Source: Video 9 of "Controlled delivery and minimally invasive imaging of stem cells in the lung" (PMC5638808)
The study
The authors put mesenchymal stem cells (MSCs) into rat, pig and human lungs through the airway in small liquid plugs, and build thin optical probes to look at the cells in place.

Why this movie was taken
It belongs to the rat trachea experiments. MSCs labelled with 655-nm quantum dots (red) were instilled as a liquid plug (for the trachea, about 35 µL at about 1 mL/s; 2.0 × 10^7 cells/mL) and left 4–6 h before imaging. The fluorescence view comes from a GRIN-lens probe (about 0.7 mm wide) inside the trachea (about 3.4 mm wide). The caption says a side-view probe, with a 45° micromirror at its tip to face the airway wall; the companion Video 8 uses a front-view probe. File order points to Video 9, but the frames do not confirm which probe was used. Signal strength also depends on distance from the probe. Single panel; no scale bar, clock or frame interval is given.

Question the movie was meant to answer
Where is labelled-cell signal found on the tracheal surface, and how is it distributed?

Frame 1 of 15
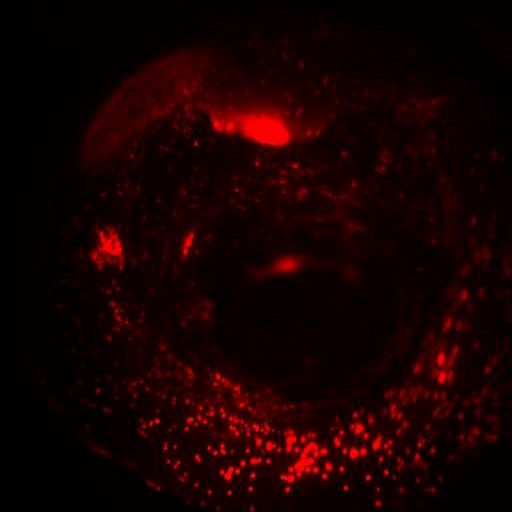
The trachea here is an air-filled tube carrying a coat of delivered mesenchymal stem cells (MSCs) on its inner wall. Its lining is normally a ciliated epithelium under a thin layer of liquid and mucus, which the cilia sweep toward the larynx, carrying trapped particles out. A liquid plug pushed down such a tube leaves a film behind it, and that film should deposit suspended cells on the wall; 35 µL at this density carries about 700,000 MSCs. The movie asks where their label lies 4–6 h later, after time for settling, attachment and some clearance.

Quantum-dot signal is already widespread but patchy. Many separate puncta, probably single MSCs or small groups, surround a dark central region that is most likely open lumen running away from the probe. They are densest along one arc of the wall and sparser opposite, where a few large, intense patches stand out. Those patches could be cell aggregates or pooled, label-rich liquid, though nearness to the probe would also brighten them. Uneven film drainage or gravity could explain the dense arc, but the animal's orientation is unknown. The quantum dots report label location; they cannot show that cells are alive or firmly attached.

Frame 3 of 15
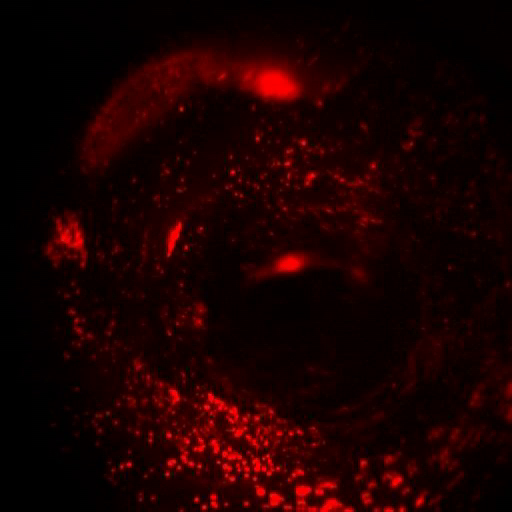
The delivered MSC label keeps its arrangement on the tracheal wall while the probe apparently moves deeper along the airway. Separate puncta and large deposits spread outward together from near the lumen, by about an eighth per frame, and keep their neighbours: the ragged lateral deposit, the narrow one beside it and the largest patch all shift without breaking up. In a view along the airway, mucociliary transport toward the probe would also look like outward spread, so this pattern alone cannot exclude drift of the whole coat; no cells slip past one another, which argues against crawling or local streaming. Wall around an open lumen is what the study's front-view probe shows in bright field, whereas its side-view fluorescence movie shows labelled wall sliding past with no lumen. The probe here is therefore almost certainly the front-view one.

The densely coated arc continues into deeper wall, where a crowded field of puncta now resolves, and the sparser opposite side also separates into many puncta. Closer approach reveals these cells; it does not mean more have arrived. The diffuse outer crescent stays fixed while the wall moves past, so it is probably label or scattered light at the probe, rather than wall-bound cells.

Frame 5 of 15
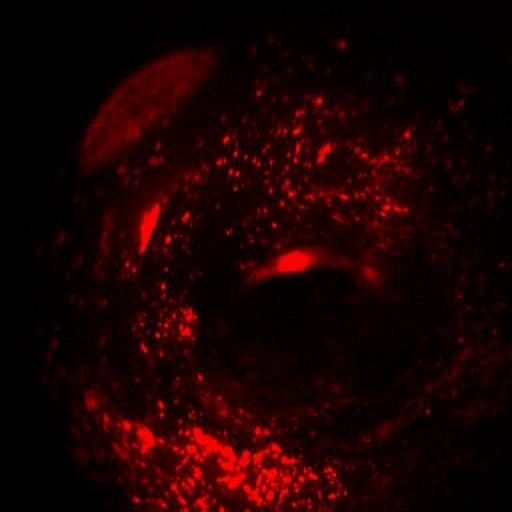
The MSC label is unevenly deposited along the trachea as well as around it, and the coating still behaves as one coherent layer while the probe advances. The puncta on the sparser side fan outward in the same constellation, the narrow deposit enlarges as it nears, and a blurred group beside the lumen resolves into separate puncta, probably single MSCs or small groups. The largest patch leaves the view while the diffuse crescent stays, supporting a probe origin for the crescent.

The densest field brightens and crowds together as the probe approaches, but it ends beside a sparsely labelled sector and seems to thin out deeper down. A liquid film that drained or broke up unevenly could leave such islands, though distance also dims deeper wall. The bowed deposit at the lumen edge grows but hardly shifts, as expected for label farther down the airway. Faint bands curving around the lumen may follow the ridges of the cartilage rings, with label or scattered light outlining them; similar bands cross the wall in the study's bright-field view of a rat trachea.

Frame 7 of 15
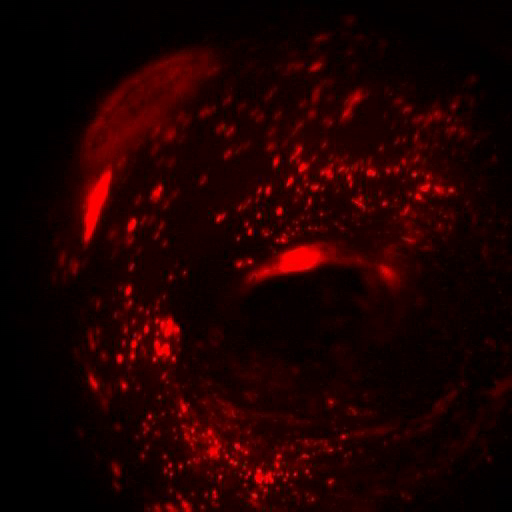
The MSC coat remains a coherent, island-like deposit, and the advancing probe now reaches a new stretch of wall. The most crowded field slides almost entirely out of view, and behind it the same side of the trachea carries smaller, better separated puncta with a few tight knots. Label therefore continues deeper, but more sparsely.

On the side wall, a two-lobed cluster keeps its shape as it moves outward, and its surrounding puncta keep their places, so it is probably a cohesive clump of MSCs, perhaps held in mucus. It ends abruptly against nearly unlabelled wall; either the film broke there or a ridge hides what lies behind.

The bowed deposit widens slowly yet is already intense despite its distance, so nearness alone cannot explain its brightness. Concentrated cells or label pooled along a fold is a plausible guess. Neighbouring puncta do not slip past one another, though drift of the whole coat toward the probe would look like probe travel in this view.

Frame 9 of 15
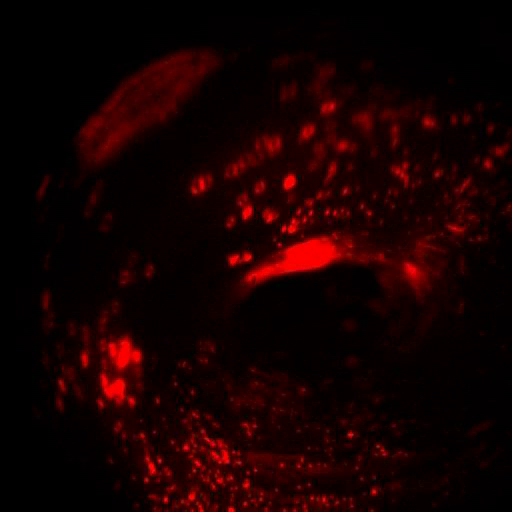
The MSC deposit moves with the tracheal wall as the probe advances, with the larger step coming late in the interval. The faint curved bands shift outward together with puncta lying at the same distance from the lumen. If those bands are surface relief such as cartilage ridges, the cells are not being carried along the wall by cilia; this is the best check on clearance so far, because drift toward the probe would otherwise look like approach. The two-lobed cluster moves outward and enlarges with both lobes intact, consistent with a cohesive clump. The wall just deeper than it remains almost unlabelled on closer approach, showing only a few dim puncta, so a real gap in the coating now seems likelier than cells hidden by a ridge. The clump may mark where the liquid film ended or broke up, although that is a guess.

Beyond the gap, hazy label near the lumen resolves into small puncta, so cells were delivered farther down as well. The bowed deposit widens while its neighbouring pair of puncta stays beside it, which suggests that it too is held in place. Nearby puncta look split or hollow, probably from defocus or probe optics rather than label distribution inside cells.

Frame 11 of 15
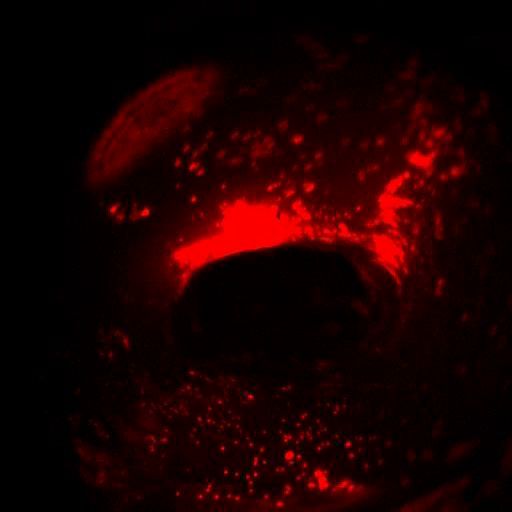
The MSC label is most concentrated along the rim of the lumen, which comes into view through a plain advance followed by a step that also swings sideways. At first the nearby puncta fan outward together and blur into rings, a defocus effect. The two-lobed clump slides toward the edge of the view and its lobes draw apart until a dark gap separates them, so it may be two neighbouring clumps rather than one mass. In the next step the rim widens by only about a fifth but shifts across the airway view by roughly an eighth of its width. The nearby wall is sharp again and the probe-fixed crescent itself moves slightly, so the probe or its optics were probably readjusted. The clump is gone and most single puncta can no longer be matched, so lack of cell movement cannot be checked across this step.

The bowed deposit is probably the same one, now broader and ragged, with puncta at its margin and probably the same close pair beside it. A second, branching deposit rises from the side of the rim where a streaked spot lay before. Both end sharply at the lumen, so cell-rich liquid or mucus may have caught along a ridge or fold. Growth by cell arrival or division is far less likely than approach, and saturation prevents counting cells inside.

Opposite, fine puncta remain mostly separate, with a few clumps nearest the probe, so delivery reached this wall too, but without comparable pooling.

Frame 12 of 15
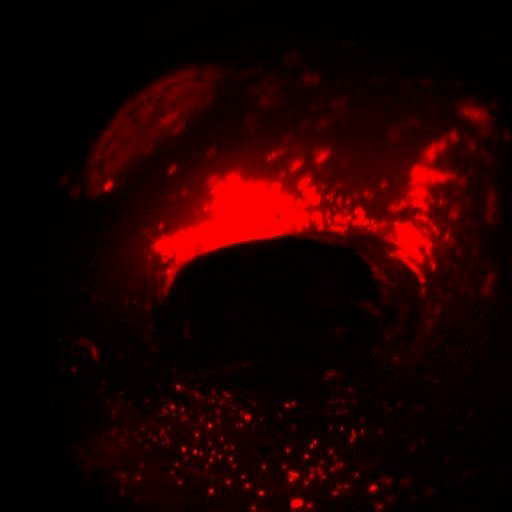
The MSC label around the lumen rim keeps its arrangement as the probe moves closer, and this straighter step lets individual deposits be matched again. The bowed deposit keeps its ragged outline, the puncta above it keep their spacing, and the branching deposit moves outward with its side branch intact. On the opposite wall, the fine puncta spread the other way, away from the lumen. The whole rim widens by roughly a fifth, as expected from approach rather than from cells arriving or crawling.

The two large deposits now look like parts of one uneven band: a row of small clumps and puncta, probably single MSCs or small groups, runs between them along the rim. Dim streaks continue just inside the rim beside the branching deposit, so some wall, or scattered light on it, extends beyond the bright edge. That favours a ridge or fold that caught cell-rich liquid, perhaps as the plug passed or its film drained. Clearance remains undetected over this short interval.

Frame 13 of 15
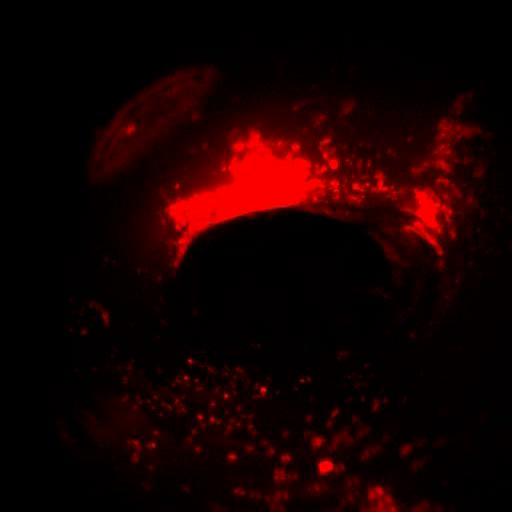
The MSC coat keeps its arrangement, but the view now slides sideways rather than simply going deeper. Both walls shift the same way while the lumen hardly widens, and near puncta move further than those by the rim, so the probe probably shifted or tilted within the airway. Cells crawling or cilia sweeping mucus should not carry opposite walls together like this. Two puncta cross the fixed crescent with the nearby wall, further evidence that the crescent itself belongs to the probe.

Along the outer margin of the bowed deposit, rounded lobes now stand apart, and the dimmer branching deposit breaks into granules. Both look more like packed MSCs or small clumps than label-rich liquid alone, although the bowed deposit's saturated core remains unresolved. The crescent dims by more than a third at the same time, so the dimming probably reflects weaker illumination or display brightness, not label loss.

The opposite wall brings more blurred clumps into view nearest the probe, so it too carries local aggregates, though none as extensive as the rim deposit.

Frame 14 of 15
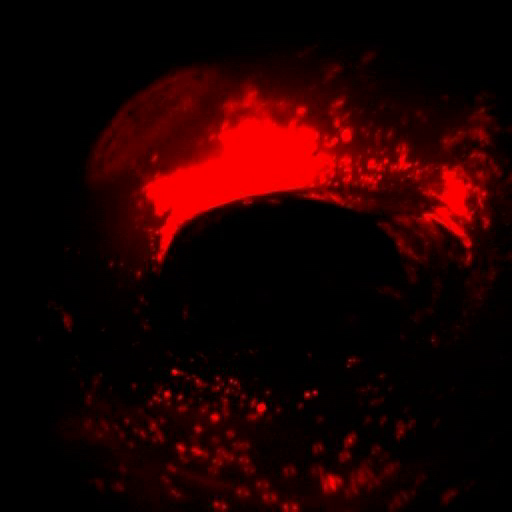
The MSC coat keeps its arrangement while the probe resumes its advance, so the same deposits spread outward around the lumen. The bowed and branching deposits move apart by roughly a fifth, the side-wall cluster slides outward, and the fine puncta opposite spread away from the lumen with their neighbours. Mucus transport toward the probe could also look like outward spread, but it should carry label off the rim; instead the bowed deposit stays against that edge as it widens.

The branching deposit brightens again, and the granular tail of the bowed deposit fills in to saturation. This recovery supports the view that the earlier dimming came from illumination or distance; cells need not have been lost or gained. Lobes on the outer margin now blur, probably as nearer wall leaves focus.

Just inside the rim, a thin dark line separates the bowed deposit from small puncta and streaks, and similar fragments sharpen beside the branching deposit. Label therefore probably continues on wall beyond a ridge or fold, where cells are sparser or partly hidden. That strengthens the idea that relief helped trap cell-rich liquid, although direct scatter from the bright deposit could contribute.

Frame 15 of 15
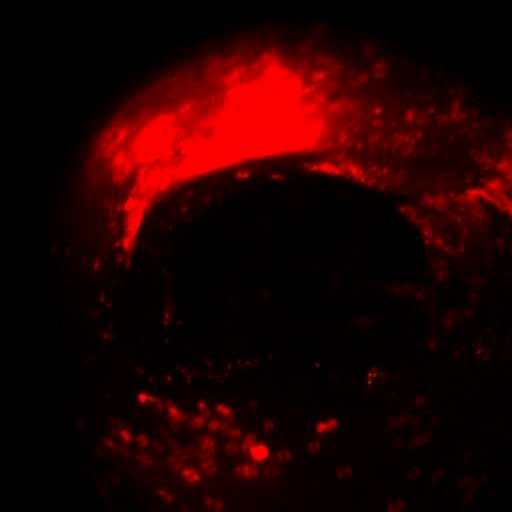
The MSC coat still holds its arrangement as the probe makes a larger advance: rim deposits and opposite puncta spread away from the lumen by roughly a third, nearer wall by up to two-fifths, and a bright punctum and a close pair on the opposite wall stay recognisable.

The fragments just inside the rim now separate clearly from the bowed deposit. Its edge moves outward further than they do, and the dark gap roughly doubles, as expected if they lie on deeper wall beyond a ridge or fold. Scatter from the deposit is now a weaker explanation. Fine puncta also resolve along this deeper wall, so MSCs probably reached it, more sparsely.

The deposit's tail separates into uneven patches, suggesting several clumps rather than one uniform pool; its core remains saturated. Its outer part now overlaps the probe-fixed crescent, so brightness there is no measure of cell number.

Overall, label lies around most of the wall seen, scattered in places, almost absent in at least one sector and concentrated near relief. No clearance appears, but viability and firm attachment remain untested.

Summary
A liquid plug pushed through an air-filled trachea should leave a film that deposits suspended MSCs on the lining, where cilia normally sweep mucus and trapped particles toward the larynx. The movie samples the result 4–6 h after delivery. With no clock or frame interval, its events can be timed only by frame.

In frames 1–5, quantum-dot label forms a patchy coat: crowded puncta along one arc, sparser puncta opposite and a few large deposits. Through frame 9, these spread outward together, by about an eighth to a fifth per frame, as the probe apparently advances, exposing thinner coating and a nearly unlabelled gap. Between frames 10 and 11 the view swings sideways, refocuses and moves somewhat closer to concentrated label along the lumen rim. Frames 12–15 bring that rim closer, with another sideways shift at 13; its margin separates into clumps, and sparse puncta appear on deeper wall. Wherever deposits can be matched, they keep their neighbours. New detail therefore reflects probe position and focus, with no detectable cell arrival, crawling or clearance.

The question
The movie answers this partly. Labelled-cell signal occurs around most of the airway wall and along the stretch travelled, but unevenly. Frames 1 and 5 show scattered puncta and a crowded arc; frames 7 and 9 show thinner coating and a gap; frames 11–15 show the largest accumulation at the lumen rim, with finer, mostly separate puncta and a few clumps opposite, and some label deeper.

Cell density cannot be measured: distance changes brightness, large deposits saturate, the outer crescent is probably probe-fixed and there is no scale. Position along the trachea and anatomical orientation are unknown. The open lumen with wall spreading around it matches the study's front-view bright-field movie. Its side-view fluorescence movie instead shows labelled wall sliding past without a lumen, so this is almost certainly the front-view recording, Supplementary Video 8, rather than Video 9.

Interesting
1. The largest deposit ends sharply at the rim, with sparser label beyond a dark gap (frames 11–15). A ridge or fold may have trapped cell-rich liquid or mucus. Confidence is moderate for relief, low for trapping. Sections through this site and repeated instillations with cells or inert beads would test whether deposition follows anatomy.

2. A two-lobed clump, its lobes clearly parted by frame 10, borders nearly unlabelled wall (frames 7–10). The film may have broken there, or MSCs may have aggregated beforehand. Confidence is high for uneven label, low for cause. Filming the plug with a dyed liquid, varying its speed and volume, and checking the suspension for aggregates would separate these.

3. Puncta do not slip past their neighbours, and in frames 7–10 they move with the curved bands, probably wall ridges. Transport toward the probe would otherwise mimic approach in this view. Mucociliary transport in rat trachea has been measured at roughly 0.5–2 mm/min, yet uncoated particles in excised tracheas stayed still (PMC6662859). At such speeds freely carried cells should clear a rat trachea well within 4–6 h, so those remaining may be attached, stuck in mucus or on poorly clearing wall. Confidence is moderate for no drift, low for lasting retention. Timed imaging of fixed sites with tracer beads, viability dye and a rinse would distinguish these.

